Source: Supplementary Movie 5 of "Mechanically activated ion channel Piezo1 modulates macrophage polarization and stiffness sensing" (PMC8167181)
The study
The authors culture mouse bone marrow-derived macrophages on surfaces of different stiffness and test whether Piezo1, a mechanically activated cation channel that lets calcium in, takes part in how the cells respond to their surroundings.

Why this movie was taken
It compares macrophages on fibronectin-coated polyacrylamide gels of 1, 20, 40 and 280 kPa (four panels, softest at left). The cells are first filmed at rest in Ringer solution, then given 300 nM and later 5 µM Yoda1, a chemical agonist of Piezo1; a label below the panels names the addition ("5um" means 5 µM). The cells express Salsa6f, a cytosolic calcium sensor made of GCaMP6f (green, calcium-sensitive) fused to tdTomato (red, calcium-independent). Colour shows the green/red ratio, from purple (low calcium) to yellow (high). Confocal, maximum projection of 3 z-positions. The printed clock runs from 0 to 687 s, about 3 s per frame. Scale bar 50 µm.

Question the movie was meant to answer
How does calcium in the macrophages behave at rest and after each Yoda1 dose, and does this depend on gel stiffness?

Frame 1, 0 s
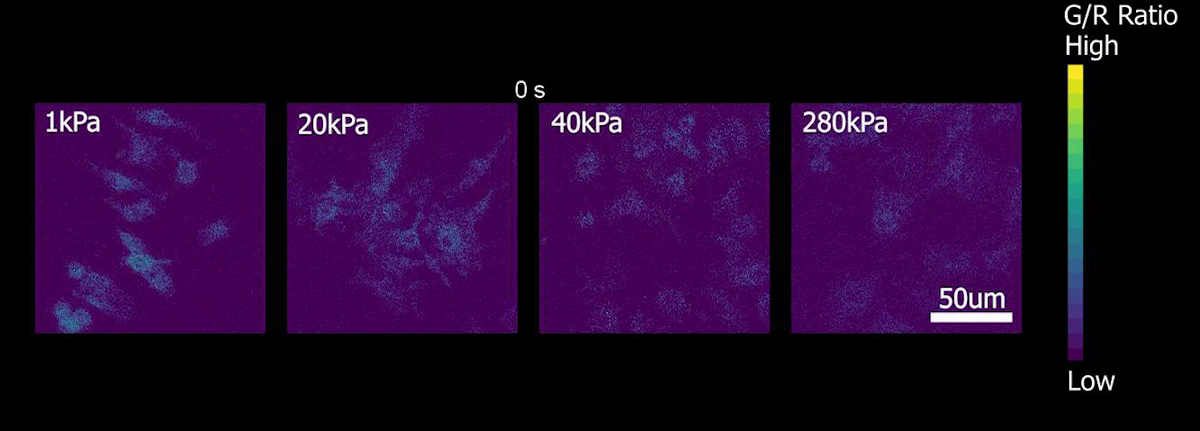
These macrophages are resting, with low cytosolic calcium on all four gels. A resting cell normally holds cytosolic calcium near 100 nM, roughly ten-thousandfold below the outside, because plasma-membrane pumps and exchangers expel it and SERCA loads it into the ER. Opening even a few calcium-permeable channels can therefore raise it quickly. Piezo1 is one such channel, opened by membrane tension; adhesion to fibronectin through integrins and actomyosin pulling against a stiff gel could feed into that tension. Yoda1 favours the open state and lowers the force needed, so the two doses will test how much Piezo1 activity each population can deliver, and whether stiffness sets it.

At 0 s the Salsa6f ratio sits near the bottom of its range, with no cell clearly in a calcium spike. Cells on 1 kPa are compact or spindle-shaped and read slightly higher; one on 20 kPa is broadly spread with protrusions, its ratio highest around a small dark centre, probably the nucleus, which this cytosolic sensor largely avoids. Cells on 40 and 280 kPa look fainter and speckled. I would not yet call that a calcium difference, since thin, dim cells give noisy ratios, and one frame cannot reveal spontaneous transients.

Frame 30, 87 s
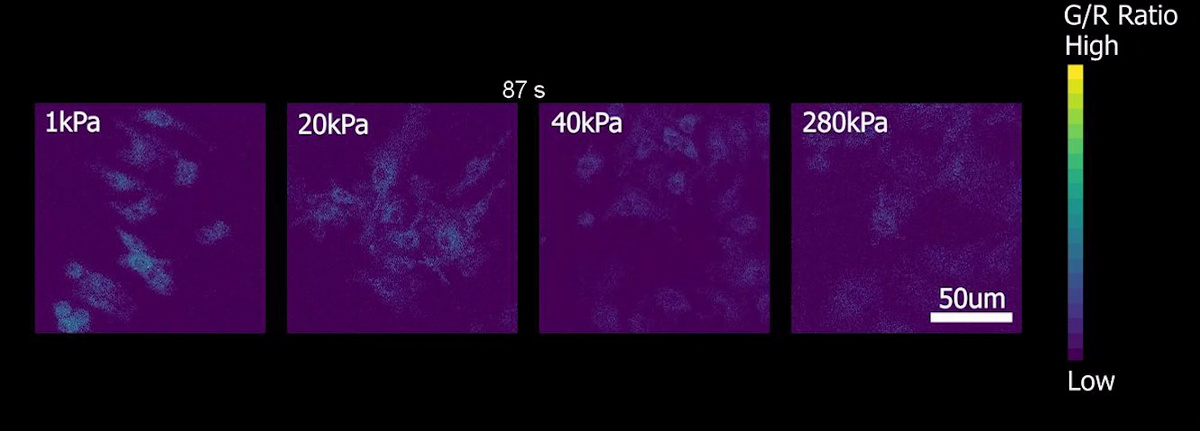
The macrophages remain at rest, and nearly all hold cytosolic calcium low and steady for these 87 s, so extrusion and ER uptake are keeping pace with any leak. One small, round cell on 40 kPa is the exception: its Salsa6f ratio starts to rise near 36 s, peaks at about 45 to 48 s at roughly twice its resting value, still below a fifth of the displayed range, and is back at baseline by 60 to 66 s, while its neighbours stay flat. That is a weak spontaneous transient confined to one cell. A brief Piezo1 opening under local membrane tension could start it, but so could IP3-driven release from the ER, and the sensor cannot tell these apart; pumps and SERCA would then clear the calcium. A cell at the edge of the 20 kPa cluster also brightens slightly around 57 to 70 s, too little to be sure of.

The 1 kPa cells still read slightly higher, without spiking, and the 280 kPa cells stay dim. So far, stiffer gel does not mean visibly higher resting calcium.

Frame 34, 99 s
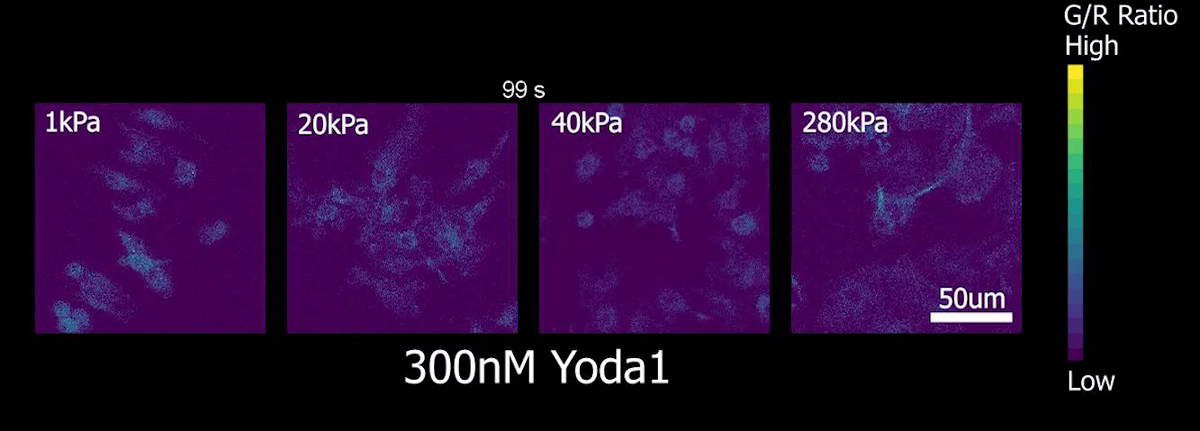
The macrophages have just met 300 nM Yoda1, labelled from 90 s, and calcium starts to rise within the same few seconds on 280 and 40 kPa. At 90 and 93 s all four populations still look resting. By 96 s the clearest local signal is on 280 kPa, along a thin process that bridges a broad cell and a small wedge-shaped cell; by 99 s this is stronger, a short process on the neighbouring small cell has lit up, and broadly spread cells emerge from the background. On 40 kPa the population mean also lifts by 96 to 99 s, with one rounded cell and a thin cell tail leading. The 20 kPa cells barely move, apart from one at the edge of the field, and the 1 kPa cells stay flat.

This fits Yoda1 opening Piezo1 that membrane tension already holds near threshold. Thin processes have much membrane per volume, so influx would raise calcium there first, though Piezo1 could also be enriched there. The 280 and 40 kPa onsets are too close to rank, and uneven drug arrival or a focus shift on adding solution could contribute. The ratio is still far below its maximum.

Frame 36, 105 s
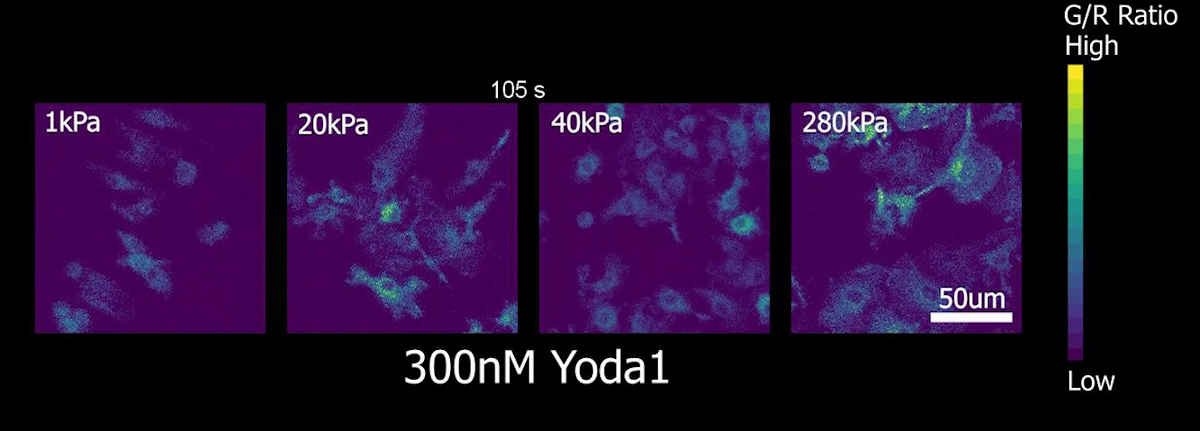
Calcium entry is now turning into cell-wide rises on the three stiffer gels, while macrophages on 1 kPa stay at baseline. On 20 kPa, a compact cell in the cluster and a lobed cell below it climb from near rest at 99 s to mid ratios by 105 s; their neighbours barely change. On 40 kPa, one rounded cell leads, brightest around its dark, probably nuclear centre, and many others rise modestly. On 280 kPa nearly every cell gains, including the broad ones.

The thin 280 kPa process now has raised calcium at both ends: in the wedge-shaped cell and in the broad cell, where a patch forms beside the nucleus on the side facing the process. Which cell owns the process is not clear. Calcium may be spreading inward along it, but local influx or ER release triggered by entering calcium could also explain both patches.

Such uneven timing between neighbours suggests cells differ in Piezo1 number, membrane tension or clearance, and argues against a simple focus shift. Separate gels could still receive drug at different times, so the silent 1 kPa cells may just be late.

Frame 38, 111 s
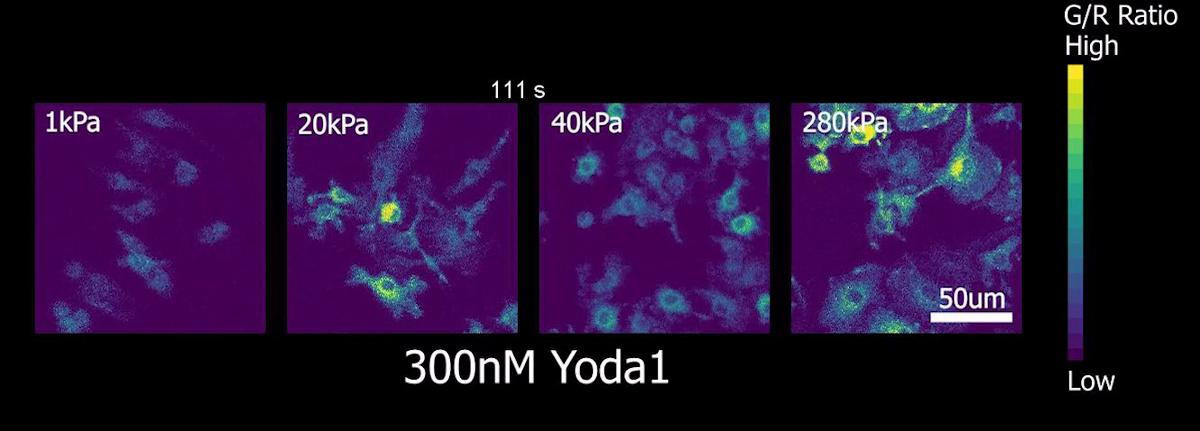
Calcium influx now outpaces clearance in a growing subset of cells on the stiffer gels, some of which reach the top of the displayed Salsa6f range. On 280 kPa, a small round cell climbs to about a third of the range by 108 s, then roughly doubles to three-quarters by 111 s. So steep a step suggests amplification, perhaps Piezo1 influx triggering IP3-receptor release from the ER, though a small cell also fills quickly through its large surface-to-volume ratio.

In the broad cell at the end of the thin process, the high-calcium patch strengthens in place beside the nucleus, while the broad lamella stays low. This favours a local source, probably ER-rich cytoplasm, over inward spread, although thin lamella may read low.

On 20 kPa, the compact cell climbs to three-quarters of the range and an edge cell joins, while the lobed cell's outer lobes level off. Many 40 kPa cells climb modestly; their early leader has plateaued. The 1 kPa population remains flat 21 s after the label, making simple lateness less likely but not excluded.

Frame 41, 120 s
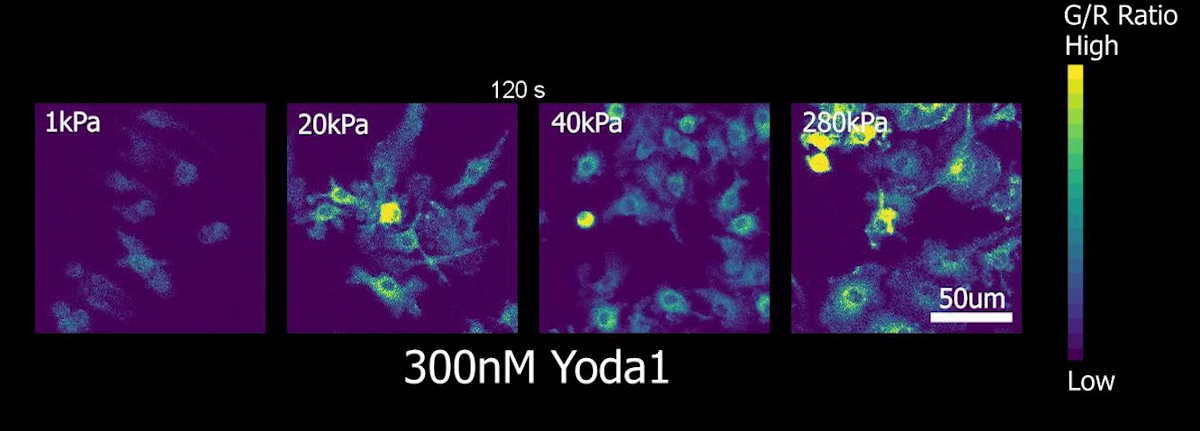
Calcium is now rising in two modes: some macrophages fill abruptly, while most broad cells climb slowly or level off. A small round cell on 40 kPa goes from under a quarter of the range at 111 s to near maximum by 120 s, and on 280 kPa the round cell and its neighbour saturate and stay there. Persistence at the top fits continuing Piezo1 influx, possibly amplified by ER release, although the display can no longer show further increases. These rounded cells also show that wide spreading is not required for a strong response.

On 280 kPa, the small cell with the short process now intensifies beside its nucleus to near saturation, while the patch in the broad cell at the thin process has stopped growing. More 20 kPa cells join, yet the lobed cell there dims slightly, so clearance may be catching up; Yoda1 slows Piezo1 inactivation (PMC4456433), which makes fast inactivation a less likely cause.

The mean rise now follows stiffness in these fields: about 36% of the displayed range on 280 kPa, 26% on 40, 20% on 20 and almost none on 1 kPa, 30 s after the label. That fits stronger Piezo1 responsiveness on stiffer gels, though with one field each.

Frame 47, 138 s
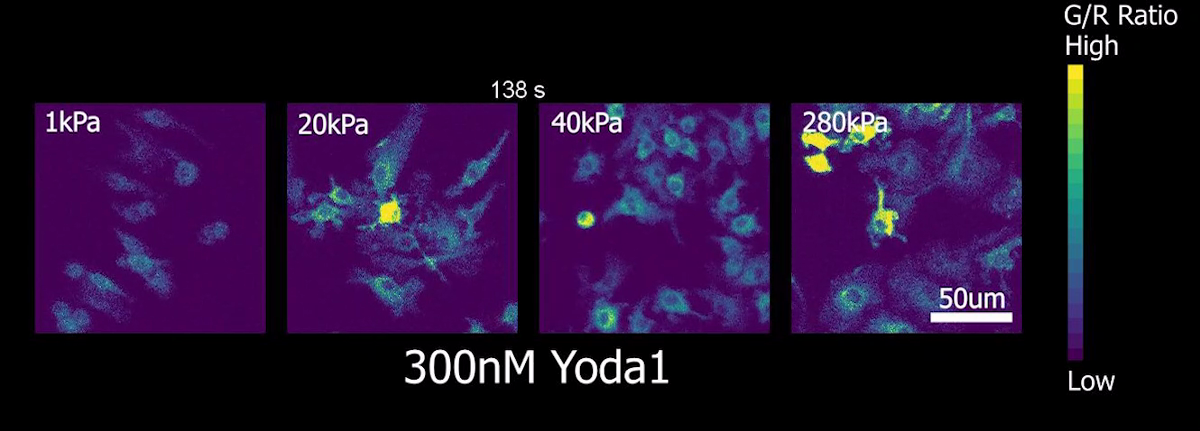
Clearance is now overtaking calcium entry in most responding macrophages although Yoda1 is still present, so the low dose gives many cells a transient rather than a plateau. On 280 kPa, the broad cell at the thin process loses its bright patch beside the nucleus within about 15 s, and other spread cells dim more gradually. On 20 kPa the lobed cell and the cells at the cluster's edge fall, the tall cell peaks near 135 s and starts to drop, and most 40 kPa cells drift down. Calcium-activated plasma-membrane pumps and SERCA probably drive this, with fading Piezo1 current or an end to ER release helping; the rapid loss of the perinuclear patch suits the latter.

The compact 20 kPa cell and saturated 280 kPa cells still stay near maximum, and a small 280 kPa cell fills its short process as neighbours decline. This divergence argues against bleaching or focus drift.

On 1 kPa the first clear response appears: one elongated cell rises abruptly between about 129 and 138 s, to almost a third of the range, while most of its neighbours stay near rest. A lag of some 40 s on soft gel could reflect low membrane tension or later drug arrival.

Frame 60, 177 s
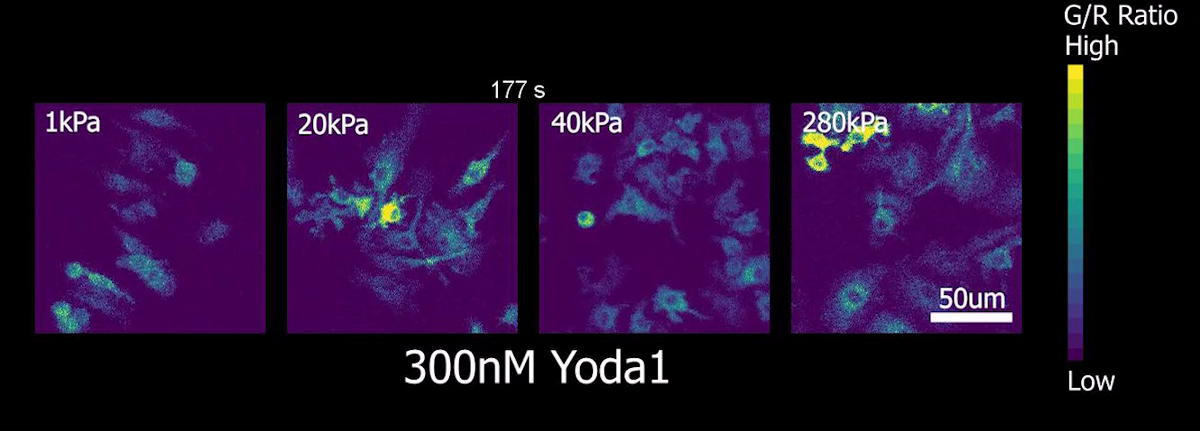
Macrophages on 1 kPa are now being recruited, modestly and late, while most cells on the stiffer gels keep clearing calcium. The elongated 1 kPa cell that led is joined from about 144 s by the small round cell next to it, which reaches mid-range Salsa6f ratios by 156 s, and a cell in the corner and another higher up follow by 177 s. So soft gel does not abolish the response, and the early difference between gels was partly a matter of latency; slow drug arrival or lower membrane tension could both explain the delay.

On 280 kPa, the small cell with the filled process holds until about 144 s, then falls to about a third of the range by 165 s, process and body together, still well above rest. High calcium is therefore largely reversible under Yoda1, probably because influx or ER release drops below pump capacity. The round cells there, and the compact 20 kPa cell, remain high. Neighbours of that compact cell rise again around 150 to 165 s, then partly recover, suggesting asynchronous, repeatable transients rather than one shared drug wave.

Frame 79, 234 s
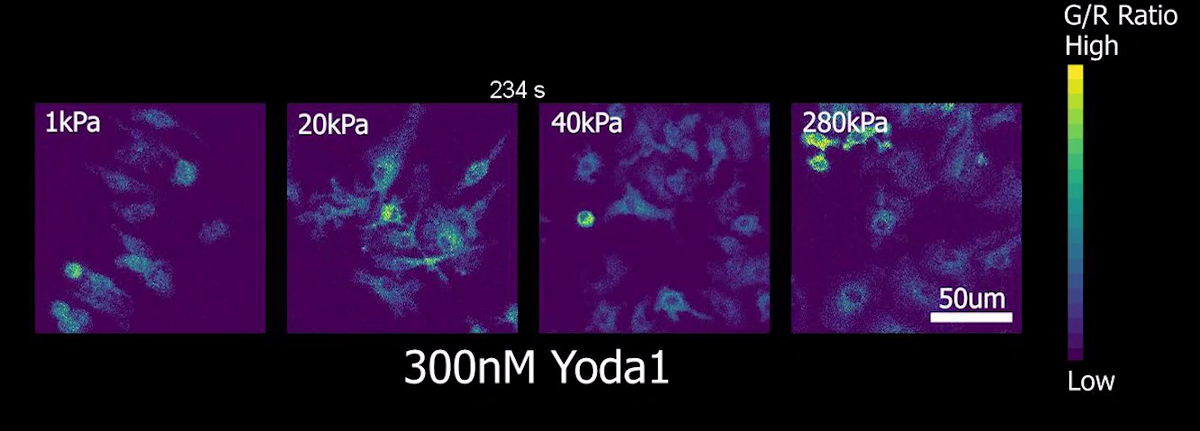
Even the strongest responders are now lowering their calcium, so their recovery is slow rather than absent. The compact 20 kPa macrophage declines gradually from the top of the range, and the saturated 280 kPa cluster falls visibly between about 216 and 234 s; clipping may hide an earlier start. Their slow exit probably reflects large Piezo1 influx that pumps and SERCA outpace only as the current fades, or calcium-loaded mitochondria releasing their store.

Other cells move the opposite way. On 40 kPa the small round cell dips until about 198 s, then climbs high again; the round 1 kPa cell likewise dips and then exceeds its earlier level by 231 to 234 s, while its elongated neighbour fluctuates at a third of the range or less. On 20 kPa a broad cell in the cluster doubles its ratio between about 207 and 219 s, then eases. These opposed changes argue against simple bleaching and suggest each cell cycles independently, perhaps through ER release and refilling. Most 280 kPa spread cells are low, though still above rest, and the mean rise is now alike on 20, 40 and 280 kPa, so the initial stiffness ranking does not predict the sustained calcium level.

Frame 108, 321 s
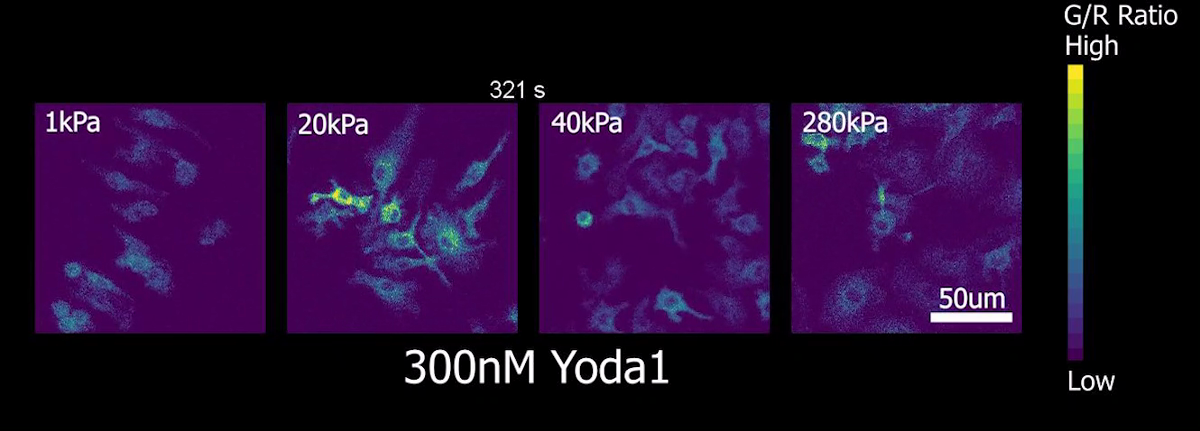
Under continued 300 nM Yoda1, the macrophage populations settle at low ratios, still clearly above rest on the three stiffer gels, while single cells fire repeated calcium transients. On 20 kPa, a branched cell at the cluster's edge is low at 249 s, peaks near 267 s, falls by about 279 s, partly rises again near 297 s and is near maximum at 321 s; its lower neighbour fires separately near 285 s. Repetition in one cell fits cycles of ER release and refilling, with Piezo1 influx probably supplying the calcium, though intermittent Piezo1 opening at protrusions could do the same.

On 280 kPa, an elongated cell lights up along its length at 291 s and is back down by 306 s. By 321 s a short, narrow process brightens about fourfold while the adjoining cell body does not change, suggesting local entry confined by cytosolic buffering and pumps. The saturated cluster keeps declining, although its lowest cell flares at about 276 s, so recovery is not smooth.

The small round cells on 1 and 40 kPa also keep firing: the first peaks again near 279 s, the second near 255, 279 and 309 s, almost as high as before. Repeated spiking therefore occurs on every gel, in too few cells to rank stiffness.

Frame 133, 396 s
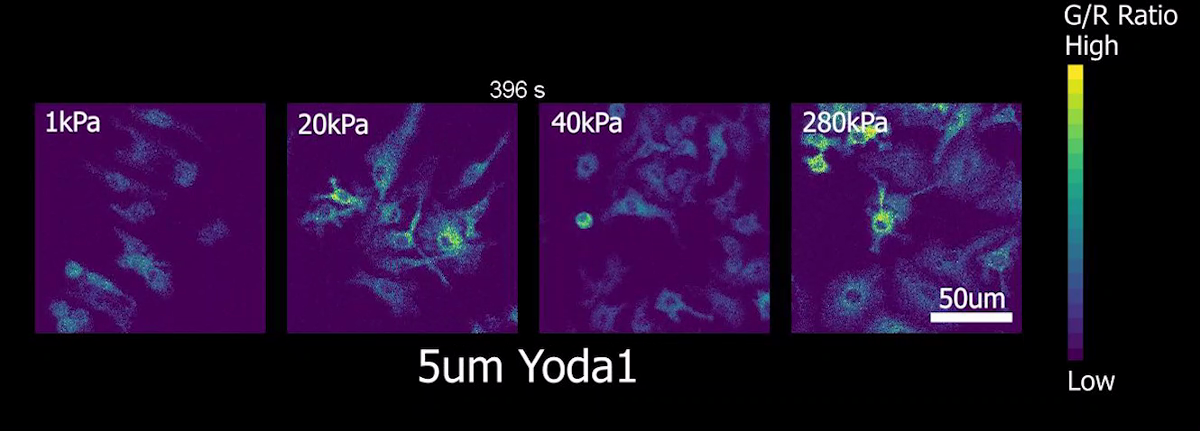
Raising Yoda1 to 5 µM, labelled from 390 s, restarts calcium entry, and macrophages on 280 kPa lead by a few seconds. They were nearly all back at low Salsa6f ratios by 384 s; by 396 s the small cell with the short process is high in body and process, the cluster has re-brightened, and broad cells rise modestly. These cells were therefore neither exhausted nor fully desensitized; more agonist probably recruits further Piezo1 openings, pushing influx past clearance. On 40 kPa the small round cell, low at 384 s, climbs from 390 s and is past half of the range by 396 s, while most neighbours and the 1 kPa cells barely change. At 300 nM, 40 kPa had started together with 280 kPa, so this lead is new, and a few seconds' difference in drug arrival could produce it.

Before the addition, the 280 kPa process lost its calcium by about 336 s without its body rising, supporting local entry. On 20 kPa, cells kept firing out of step: the compact cell flared near 333 and 375 s, so its earlier decline was not lasting recovery. This background firing masks any early 5 µM response there.

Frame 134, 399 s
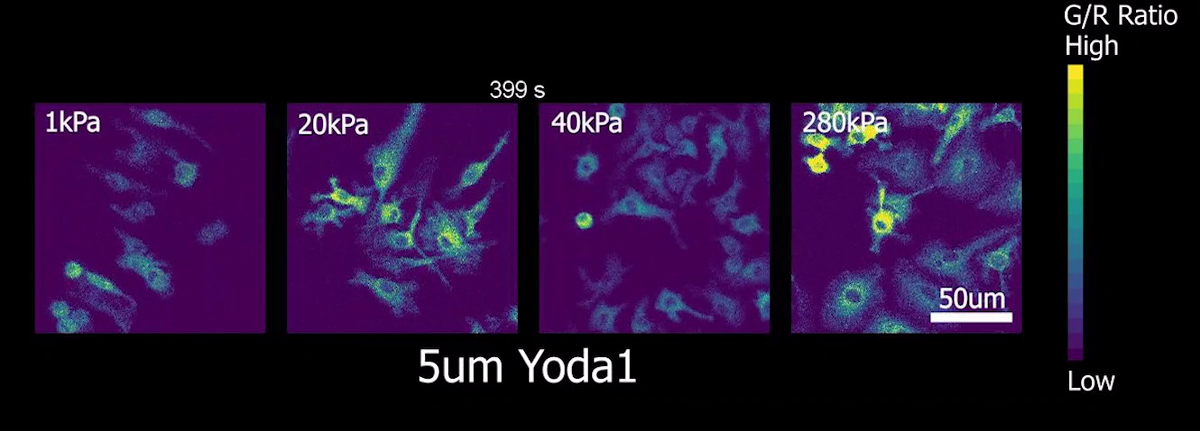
The 5 µM dose now drives calcium up in most 280 and 20 kPa macrophages together, unlike the scattered firing before it. Within 3 s on 280 kPa, the two round cluster cells and the small cell with the short process go from about 65 to 70% of the range to around 90%, the elongated cell rises along its length, and broad cells gain mainly around the nucleus. Such synchrony points to the shared agonist opening many Piezo1 channels at once. The perinuclear gain could reflect ER release triggered by influx, or simply thicker cytoplasm giving a stronger reading than the thin lamella.

On 20 kPa, previously quieter cells rise together, including the spindle cell away from the cluster and the tall cell at its top, so a 5 µM response now stands out from the background firing. The 40 kPa cells gain modestly. On 1 kPa, the small round cell, its elongated neighbour, the round cell with the short process and others already rise clearly, about 9 s after the label and at nearly the same time as cells on the stiffer gels, against a lag of 40 s or more at 300 nM; more agonist probably compensates for low tension, though faster drug arrival or prior exposure could contribute.

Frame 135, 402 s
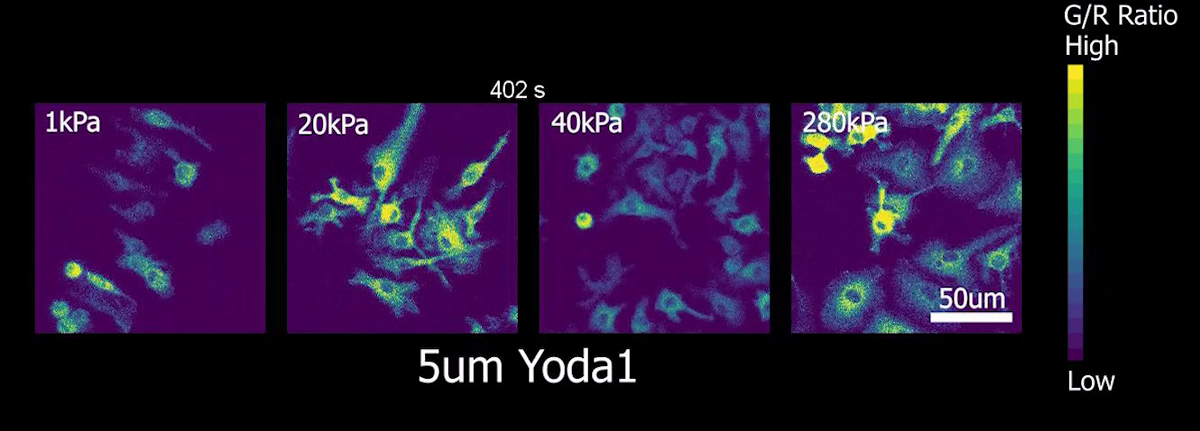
Calcium influx is still outrunning clearance, and the 20 kPa macrophages are now rising fastest, although the 280 kPa cells remain highest overall. In 3 s the compact 20 kPa cell goes from mid-to-high to near saturation over most of its cytoplasm, while the tall cell, the broad cluster cell, the spindle cell and the lobed cell below all climb. The tall cell and the broad cell gain most beside the nucleus and much less in their outer cytoplasm. ER release triggered by Piezo1 influx could explain this, though thin regions may still under-report.

The agonist does not make all cells equal: a faint, spread cell amid the cluster stays low and the angular cell beside it, with the thin process, rises only to mid ratios, so Piezo1 number, tension or clearance probably still differ.

On 1 kPa, the small round cell and its elongated neighbour now reach high ratios, so soft gel does not prevent a strong response. Broad 280 kPa cells keep rising, and most 40 kPa cells also climb, from low towards low-to-mid ratios.

